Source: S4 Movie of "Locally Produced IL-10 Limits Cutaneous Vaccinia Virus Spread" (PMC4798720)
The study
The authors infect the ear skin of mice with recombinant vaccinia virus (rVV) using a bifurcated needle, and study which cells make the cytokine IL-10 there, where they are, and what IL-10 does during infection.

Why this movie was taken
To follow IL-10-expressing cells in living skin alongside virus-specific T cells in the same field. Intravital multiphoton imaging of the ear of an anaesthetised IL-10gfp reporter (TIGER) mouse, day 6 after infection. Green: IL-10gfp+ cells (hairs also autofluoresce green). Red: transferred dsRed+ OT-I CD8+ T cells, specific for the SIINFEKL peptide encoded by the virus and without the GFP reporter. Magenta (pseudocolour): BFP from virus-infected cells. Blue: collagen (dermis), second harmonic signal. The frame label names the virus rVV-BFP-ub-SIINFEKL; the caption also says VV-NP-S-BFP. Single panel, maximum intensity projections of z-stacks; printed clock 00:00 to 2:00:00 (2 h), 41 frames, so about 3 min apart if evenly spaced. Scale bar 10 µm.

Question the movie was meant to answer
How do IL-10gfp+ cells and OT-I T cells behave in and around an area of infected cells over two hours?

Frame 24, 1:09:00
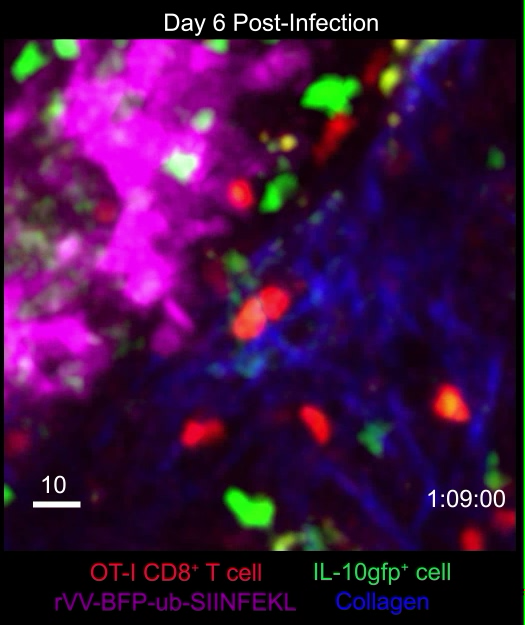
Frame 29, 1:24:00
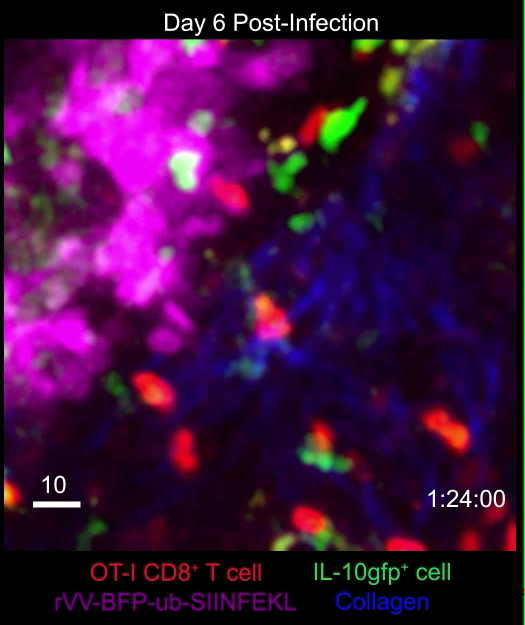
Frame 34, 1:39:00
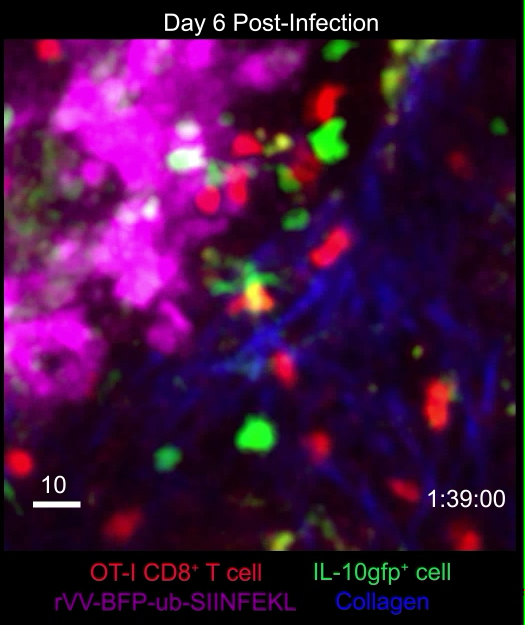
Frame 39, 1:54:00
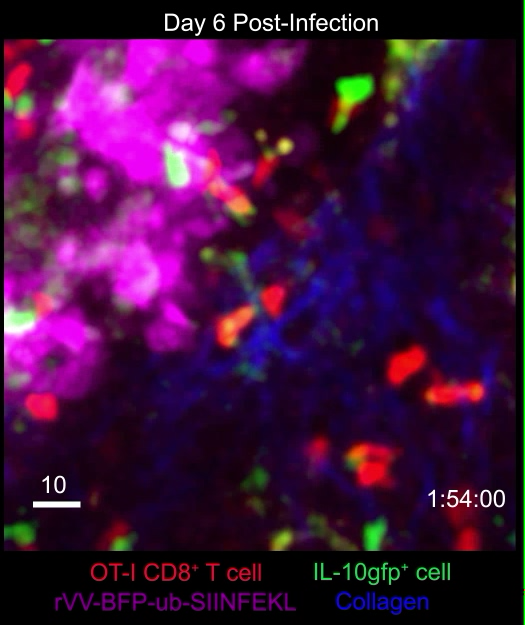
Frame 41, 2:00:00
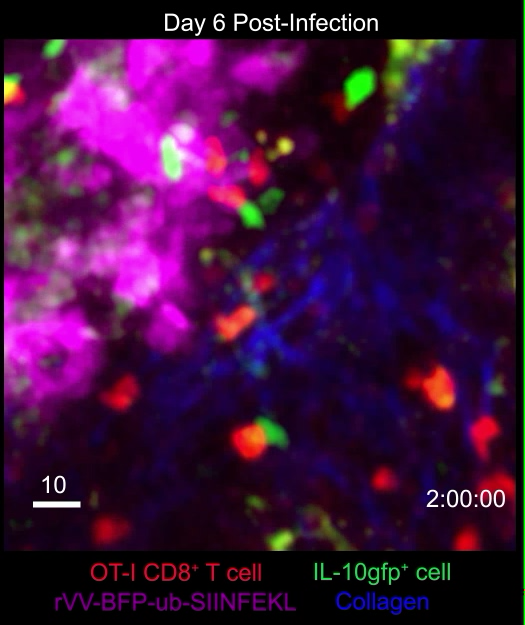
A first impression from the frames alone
The longest OT-I/IL-10gfp+ association involves an IL-10gfp+ cell without visible BFP, outside the patch. Frames: from about 1:09 to 2:00 an OT-I signal is beside or over a bright IL-10gfp+ cell at nearly every displayed time, changing sides and then staying with its thin tail as it crawls at 1:51-1:54. The notes describe parts of this; taken together it could last about 50 min, much longer than the roughly 15 min margin arrest beside a BFP-overlapping cell. Established knowledge: OT-I cells normally arrest on cells presenting SIINFEKL. Inference: the partner may present acquired antigen, may be infected with BFP below detection, or may be tethered independently of antigen. Other OT-I cells visit, so partner identity is uncertain.

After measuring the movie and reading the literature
Two immune cells stay paired beside infected skin
In a flat projection of one movie of infected mouse skin, one pair made of a virus-specific killer T cell and a bright IL-10-reporter cell stays side by side for at least 39 and probably about 51 minutes just outside the visibly infected patch, but true contact and its cause are untested.

The tests that would settle this cannot be run: there are no z-stacks, no non-specific T cells, no blockade and no calcium signal. What follows concerns 1 pair in 1 flattened movie.

In a dark corridor between the infected patch and the collagen, a virus-specific OT-I cell stays beside one bright IL-10gfp+ cell. Their projected outlines meet in 18 of 18 frames from 1:09 to 2:00. Before 1:21 the IL-10gfp+ cell sits in a cluster, so 14 of 14 frames (39 min) are secure. With stricter masks only 9 of 14 still touch, the rest showing small gaps, so the cells are adjacent rather than proven to touch. At 1:39 there are two red bodies. Brightness suggests that the first cell slid round the left flank while a brighter visitor came and went; a handover remains possible.

Crowding alone does not easily give this. None of 27 time shifts of the red channel reproduces the secure 14-frame run, and 300 sideways moves give at most 12 frames against 18. Against it, the pair was chosen for being long, the corridor usually holds some OT-I signal, and the two cells' co-movement is not exceptional. It is the longest pair my tracker found, the next lasting 6 frames, but only 7 of 144 IL-10gfp+ tracks are long enough to compete.

The partner has no BFP above its surroundings, while the margin cell is strongly positive by the same measure. This excludes bright infection, not weak infection. By the paper's flow cytometry the partner is most likely a T cell. Two T cells loosely held together, or in the same space, is the simplest reading; antigen presentation is untested.

The passages and figures I read do not analyse such pairs. Fig 6A shows this field but circles another cell. It labels the same relative scale bar 20 where the movie says 10, and cell size favours 20. Fig 4's side view shows IL-10gfp+ cells mostly beneath the lesion, a reminder that depth matters. S5 is too coarse and shows no excess; S6 lacks OT-I cells.

The nearest opened paper reports CTL-Treg contacts of 1-4 min in Friend virus infection; Listeria-specific CD8 cells can hold infected cells for 30 min. What is left as new is one unusually long projected pairing with an IL-10 reporter cell in vaccinia-infected skin. The original z-stacks would decide whether it is contact.

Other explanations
1. Overlap in projection or co-trapping in the corridor without contact: about 35%. For: depth discarded, high background occupancy and ordinary co-movement, gaps with strict masks. Against: run exceeds nulls.
2. Cognate contact with a partner presenting SIINFEKL (acquired, or infected below BFP detection): about 12%. For: cognate antigen is known to arrest OT-I cells (opened). Against: no BFP above surroundings, partner probably a T cell, the OT-I cell changes sides and moves. Untested.
3. Bleed-through, double-coloured cell or file artefact: under 3%. Red is displaced from green and changes sides; successive frames all differ, and the display step at f19 precedes the event.
Separate identity question, compatible with 1 or 2 or the main reading: OT-I cells taking turns at f32-35, about 25%. For: two red bodies at f34. Against: brightness fits a newcomer that leaves.

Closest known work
Nearest: PMC10371334 (opened): intravital imaging of virus-specific CTLs and GFP+ Tregs in Friend virus bone marrow. Same: contacts of CTLs with a regulatory-type T cell in a viral infection, within 0-3 µm. Differs: 1-4 min, FoxP3+ Tregs, other tissue. Left as new: one much longer projected pairing, with an IL-10 reporter cell in vaccinia-infected skin.
PMC4798720 (source, opened): same field; location and speed only.
PMC3063765 (opened): Listeria-specific CD8 T cells contact infected cells for up to the 30-min imaging period. Differs: visibly infected partner, spleen.
PMC8442869 (opened): OT-I memory cells arrest in monocyte clusters on cognate antigen; non-cognate cells also slow there. Differs: spleen, memory cells.
PMC6143661 (opened): activated CD8 T cells cluster through LFA-1/ICAM-1 in tumours. Same: T cell-T cell adhesion in tissue. Differs: tumour clusters, no timed pair.
PMC4324967 (search abstract only): human CD8 T cells presenting acquired melanoma peptides to sister T cells.

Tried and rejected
Co-movement as proof of tethering: not beyond other pairs. S5 pair durations: no excess over time shift. S4 as a digital crop of S5: no convincing match. Hidden BFP in the partner: none above surroundings, margin cell strongly detected. Strict masks: contact in 9 of 14 frames only. Limits: the automatic tracker missed the large IL-10gfp+ cell in f24-27 and followed the visitor at f34, so both places were read by eye, and most tracks are too short to test "longest".

